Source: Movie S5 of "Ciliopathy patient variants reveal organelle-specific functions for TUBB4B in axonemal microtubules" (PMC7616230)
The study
The authors collect patients with primary ciliary dyskinesia (PCD, a disease of motile cilia) who carry heterozygous variants in TUBB4B, and examine airway cells from patients, cultured cell lines and mutant mice to ask what this tubulin does.

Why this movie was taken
It is one of a set of recordings of human nasal epithelial cell cultures from a healthy control and from patients, seen either from above or from the side. This one is a side view of a culture from patient P8, who is in the PCD-only group (airway disease without sensory disease). The image is greyscale transmitted light, with no fluorescent marker; a single panel. The methods describe high-speed video microscopy at more than 500 frames per second for cilia; the caption gives 12 fps, probably the playback rate. The true interval and scale are not stated, and many frames are repeats.

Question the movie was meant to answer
What do the cilia along the edge of this patient's cells look like, and how, if at all, do they move?

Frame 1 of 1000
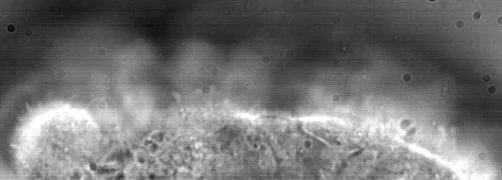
This is the edge of a nasal epithelial culture from patient P8, seen side-on so that the apical surfaces of the cells face the fluid. In healthy airway, each multiciliated cell builds some two hundred or more cilia, roughly 6–7 µm long, on basal bodies docked under its apical membrane. Each cilium contains a 9+2 axoneme of α/β-tubulin microtubules, and dynein arms slide the doublets against one another to bend it, usually around ten times a second, in coordinated strokes that move mucus. TUBB4B is one β-tubulin isotype available for building that axoneme. In a heterozygote, mutant and normal protein can both enter the tubulin pool, so a variant could limit how many cilia form, how long they grow or how they bend.

Here the cells lack the tall, even brush expected of a healthy ciliated edge. The rounded, bulging cell at one end bears only a low fringe with a few separate short spikes, and along the rest of the border the projections are patchy, with some stretches nearly bare. The spikes are probably stunted cilia, but without a ciliary marker some could be microvilli, and out-of-focus haze may hide others. One frame cannot show whether they beat; the following frames test that.

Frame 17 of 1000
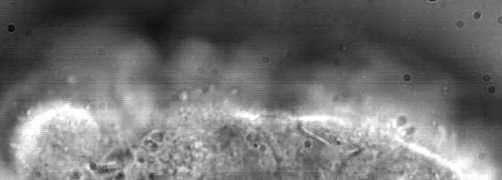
At least one of the sparse projections is a motile cilium. On the shoulder of the rounded cell, a spike that stood upright tips over within the first few frames and lies close against the membrane by mid-interval, staying low through frame 17. A second spike lower on the same cell keeps its position, and the cell body does not shift, so cell movement or bulk drift does not explain the swing. Microvilli have actin cores and do not normally sweep like this, so dynein-driven doublet sliding is the likely cause, though a push from local fluid remains possible.

Small bright points also appear and shift just above the cell's other shoulder and the neighbouring border, probably tips of other cilia moving through focus, although some could be particles. Most of the border barely changes, and no coordinated wave passes along it. The interval probably covers only part of a beat, so frequency cannot yet be judged.

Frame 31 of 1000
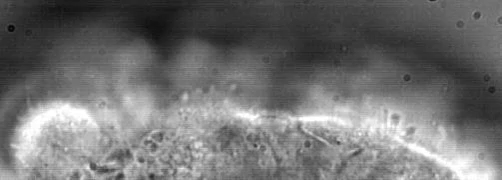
A small group of cilia on the sloping border beyond the rounded cell is now moving, so motility is not limited to one cell. A small round body at the cell surface tilts up and toward the rounded cell, mostly before frame 24, and then almost stops. As it tilts, it shows a teardrop outline that narrows toward the membrane, and a second, similar body next to it stays still. The moving body is therefore probably the swollen tip of a cilium that bends at its own base, although a stalked bleb or debris stuck to a cilium would look alike. Beside it, thin parallel shafts come into view and stand almost upright by frame 31. One cycle cannot show whether they and the body move together by coupling or by chance.

On the rounded cell, a spike stands upright again on the shoulder where one had tipped over. If it is the same cilium, it has swung back, as expected of a beat and not of a passive collapse. Between these two distant sites the bright tips above the border shift only a little, so the motion stays local, without a visible travelling wave.

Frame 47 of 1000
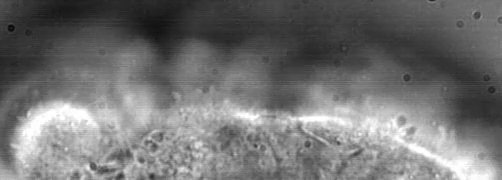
The cilia on the sloping border go into the opposite phase of their movement, so this looks like a back-and-forth beat and not a single bend. The upright shafts fade from about frame 36 and are gone by about 40, probably because they bent down or out of the focal plane. The round body stays tilted until about frame 41, then swings back the way it came, and at frame 47 it is still in mid-swing. Its similar neighbour stays still, so a force acting on this body alone explains the swing better than flow over the slope. If the body is a swollen ciliary tip, as its tapered base suggests, the force is the bending of its own axoneme; elastic recoil of a tethered bleb remains possible.

On the rounded cell, the upright shoulder spike sinks through an end-on point and is low again, which fits a second swing if it is the same cilium. A bright, rounded tip above the middle of the border also swings aside and dims, probably as another cilium bending through focus, so the border between the two sites is motile too. Still, no wave links the sites.

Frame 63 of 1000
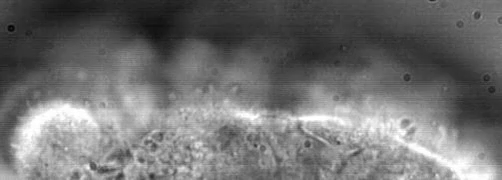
The shoulder cilium on the rounded cell starts another cycle, so its beating is repeated. It lies curved against the membrane around frame 51, shrinks to a bright point near 57, probably foreshortened as it swings through focus, and stands as a short spike at 61–63. The lower spike stays still. If this is one cilium, it was last curled about 40 frames ago, near frame 11, and the short spikes at 1 and 61 are opposite halves of the stroke: falling then, rising now. One cycle therefore takes about 40 movie frames here. The unknown interval prevents conversion to hertz.

On the sloping border, the round body finishes its swing away from the shafts by about frame 55 and then rests. The shafts nevertheless come up again from about 61. They rose together with the body in the last cycle but not in this one, so the two are probably separate cilia with different beat periods, and neither simply pushes the other. A blurred point above the rounded cell moves in and out again, probably an out-of-focus ciliary tip. Dynein-driven bending evidently operates at several sites, each on its own schedule, and no wave crosses the border between them.

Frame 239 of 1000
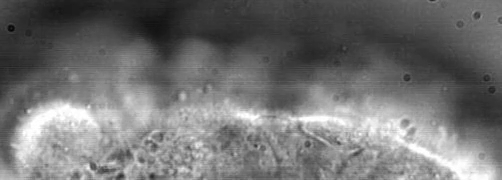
The few motile cilia are still beating several cycles later, so the motility is sustained, but the patient's border remains just as sparse. On the rounded cell's outer shoulder, a cilium curls against the membrane near frames 93, 131, 169 and 207 and stands in between, a period of about 38 movie frames, while the lower spike stays still. On the opposite shoulder, a faint, longer shaft stands at about 193 and again at 231–236. After the first of these its darker tip sweeps down beside the cell, so not every cilium here is very short. A bright point beside it returns about every 45 frames, probably another cilium on a rhythm of its own.

On the slope, the round body swings toward the shafts and back three times, at about 83–111, 145–171 and 207–231, roughly every 62 frames. The shafts stand about every 38 frames, sometimes with the body at rest, as at 185. Neighbouring cilia therefore beat at different rates, and the shafts do not drive the body, which is probably itself a ciliary tip.

Dynein-driven bending evidently works in these axonemes. The lack of a common rhythm, as well as the small number of cilia, would be expected to weaken transport, but no transport is measured here.

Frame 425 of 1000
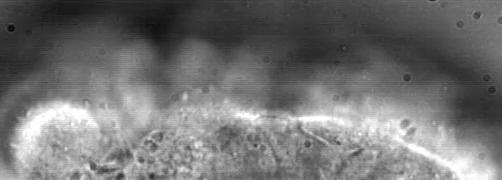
The ciliated border holds a steady state: the same few axonemes still beat and the edge remains as sparse as before. The outer-shoulder cilium stands as a short spike at 379, shortens to a bright end-on point at 386, curls onto the membrane at about 391, then rises and curls again by about 429. Across the interval its curled posture returns every 34–40 movie frames, so nothing suggests that dynein-driven bending is failing. The neighbouring lower spike stays rigid, and may be an immotile cilium or a microvillus.

On the opposite shoulder, the long faint shaft returns at 371 and 402, about 31 frames apart, so cilia on the same cell do not keep the same period. The blurred point above the cell is also present at both times, but its own cycle is nearer 38 frames, close to that of the outer cilium; whether these two are coupled is not shown. No wave crosses the border.

On the slope, the round body stays put when shafts stand at 371, swings toward them from about 389 to 413 and is back by 417, having kept its cycle of about 62 frames. It sits where it did at 239, as expected of an anchored structure such as a swollen ciliary tip, so its return does not measure mucus clearance.

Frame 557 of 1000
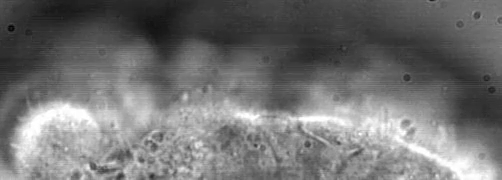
The same few axonemes keep beating and the patient's border stays as sparse, so motility neither fails nor recruits more cilia. The outer-shoulder cilium is still upright at 495, lies low at 503–511, stands near 523, is sinking at 534, lies low again at 541–549, and at 557 stands as a thin shaft longer than the short spike it shows while falling or rising. If it is one cilium, it bends through focus and its apparent length changes with phase, so a short spike in a single frame does not prove a stunted cilium.

Mid-border bright points shift at 518, are dim or displaced at 526–534 and return close to their old places by 541–549. That favours tips of anchored, beating cilia over drifting particles.

On the slope, the round body moves toward the shafts at 511–518, stays there through 534 and is back by 549, again at its old resting place. Shafts reappear at 557 with the body at rest. The two structures beat with different periods, so they coincide in some cycles and not in others, and no variable contact between them is needed to explain this.

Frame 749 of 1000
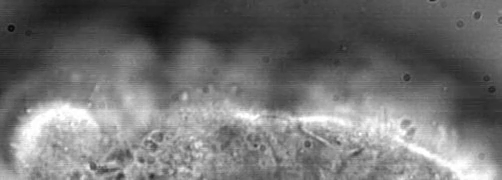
The sparse cilia are still beating with no sign of tiring, and the border has gained no new ciliated stretches, so the deficit stays stable while motility persists. On the rounded cell, the outer-shoulder cilium curls against the membrane about every 36 movie frames, for example near 683 and 719, and stands in between, around 695–703 and 733–741. It is low at 687, 718 and 749, but these are different phases: rising at 687, curled at 718 and falling as an end-on point at 749. The blurred point above the cell, probably a ciliary tip out of focus, also returns about every 36 frames here. Dynein-driven bending keeps a fairly regular rhythm.

On the slope, the round body moves toward the shafts from about 697 to 710, stays displaced through 726 and is back by 741. Taller shafts stand beside it at 710–718, and again at 749 with the body at rest. The body therefore bends on its own cycle, out of step with the shafts, as expected if it is the swollen tip of a separate cilium. Its tapered base, which shows only while it is tilted up, supports that reading over debris pushed by neighbours. Once more it returns to the same place.

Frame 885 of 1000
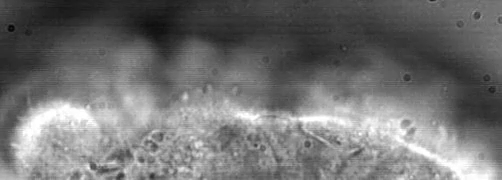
The tissue is in the same state as at 749: a few anchored cilia still beat on a border that remains largely bare. On the rounded cell, the outer-shoulder cilium is an end-on point at 823, curls on the membrane by 831, rises through a short spike to a thin upright shaft at 846–854, is a point again at 862, curls at about 867 and stands once more at 885. Its curled postures here are 36–38 frames apart, close to its earlier period, so dynein-driven bending persists with only modest variation from beat to beat.

The opposite-shoulder shaft, visible at 749 while the outer cilium was low, now appears while that cilium is upright or rising (846, 877). This shifting phase shows that the two do not share a rhythm, even though they seem to stand on one cell. Sparse neighbours probably couple poorly through the fluid, but differences between their axonemes could also set different rates.

On the slope, the round body swings toward the shafts at about 767–793 and 835–859, then stays put through 885, again returning to its resting place.

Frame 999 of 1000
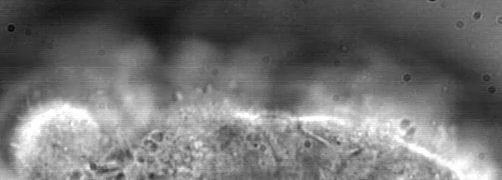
The remaining cilia beat to the end of the recording. On the rounded cell, the outer-shoulder cilium is upright at about 925, sinks through a short spike at 937 and an end-on point at 945, and is curled against the membrane at 949. It then retraces these postures, as a point at 953, a spike at 957 and a shaft by 961–965. It curls again near 983 and is rising as a shaft at 997. The next fall, from about 965 to 983, takes about as long as the rise, so this view shows no clear fast effective stroke and slow recovery stroke. A lateral bend toward or away from the viewer would be hidden, so an asymmetric stroke is not excluded.

On the slope, the round body is displaced toward the shafts at about 897–925 and 960–980 and is back by 991. Mid-border tips vanish or shift at 976–983 and reappear nearby by 999, as anchored cilia would.

The border stays sparse throughout. This fits a mutant tubulin pool that limits how many axonemes form yet allows some to bend, but the movie alone cannot show that cause.

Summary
Airway multiciliated cells move mucus when dynein arms slide axonemal doublets and bend many cilia together. In this culture from P8, a largely bare border carries a few cilia that beat from the first frames to 999, each on its own schedule. On the rounded cell, an outer-shoulder cilium curls against the membrane 27 times, about every 37 movie frames (range 32–42), while the spikes below it stay still. A longer shaft on its other shoulder repeats about every 32 frames. Bright tips above mid-border swing about every 48 and 66 frames.

On the slope, a round body leaves its resting place for about 26 frames and returns, 16 times, about every 63 frames (range 58–68). Thin shafts beside it rise about every 38 frames, with no fixed phase to the body. The body narrows toward the membrane when it tilts up, so it is probably a cilium's swollen tip and not cargo pushed by the shafts. The border neither gains cilia nor stops moving.

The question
Mostly answered. P8's cilia look few and patchy, without the dense brush that the healthy-control side view of the same set shows. Some appear short, but apparent length changes with beat phase, and the shafts at 557 and 749 are longer than the spikes. At least one may have a bulbous end. Several move actively and rhythmically, while a few spikes do not move. Neighbours beat at different periods and I saw no wave along the border.

Frequency in hertz, true length, full stroke shape and clearance remain unanswered, because interval and scale are unknown and cilia leave focus. Healthy nasal cilia beat near 10 Hz in one reference study (PMC7545929), but these frame counts cannot be compared with that. One patient culture cannot show that TUBB4B causes the sparseness.

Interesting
First, cilia a short distance apart, even on what seems one cell, keep distinct periods from about 32 to 66 frames. In dense healthy brushes, fluid coupling helps to align neighbours, so sparse cilia may simply be uncoupled; alternatively, axonemes with different amounts of mutant tubulin may beat at different rates. Different periods are well supported, the cause is a guess. Comparing beat periods with distance between cilia, in patient and control cells with original timestamps, would test this.

Second, the round body probably is a bulbous ciliary tip: it tapers to a base, pivots and returns to the same place every cycle, and a similar still body sits beside it. A stalked bleb or trapped debris remains possible. Confidence is moderate. Membrane and acetylated-tubulin staining, then electron microscopy of the same structure, would decide whether disordered microtubules fill the swelling.

Third, still spikes stand beside a beating cilium. Motile and immotile axonemes might coexist on one cell if mutant tubulin enters them unevenly, but the spikes could be microvilli. Confidence is low. Live imaging followed by acetylated-tubulin, actin and dynein staining could distinguish these.

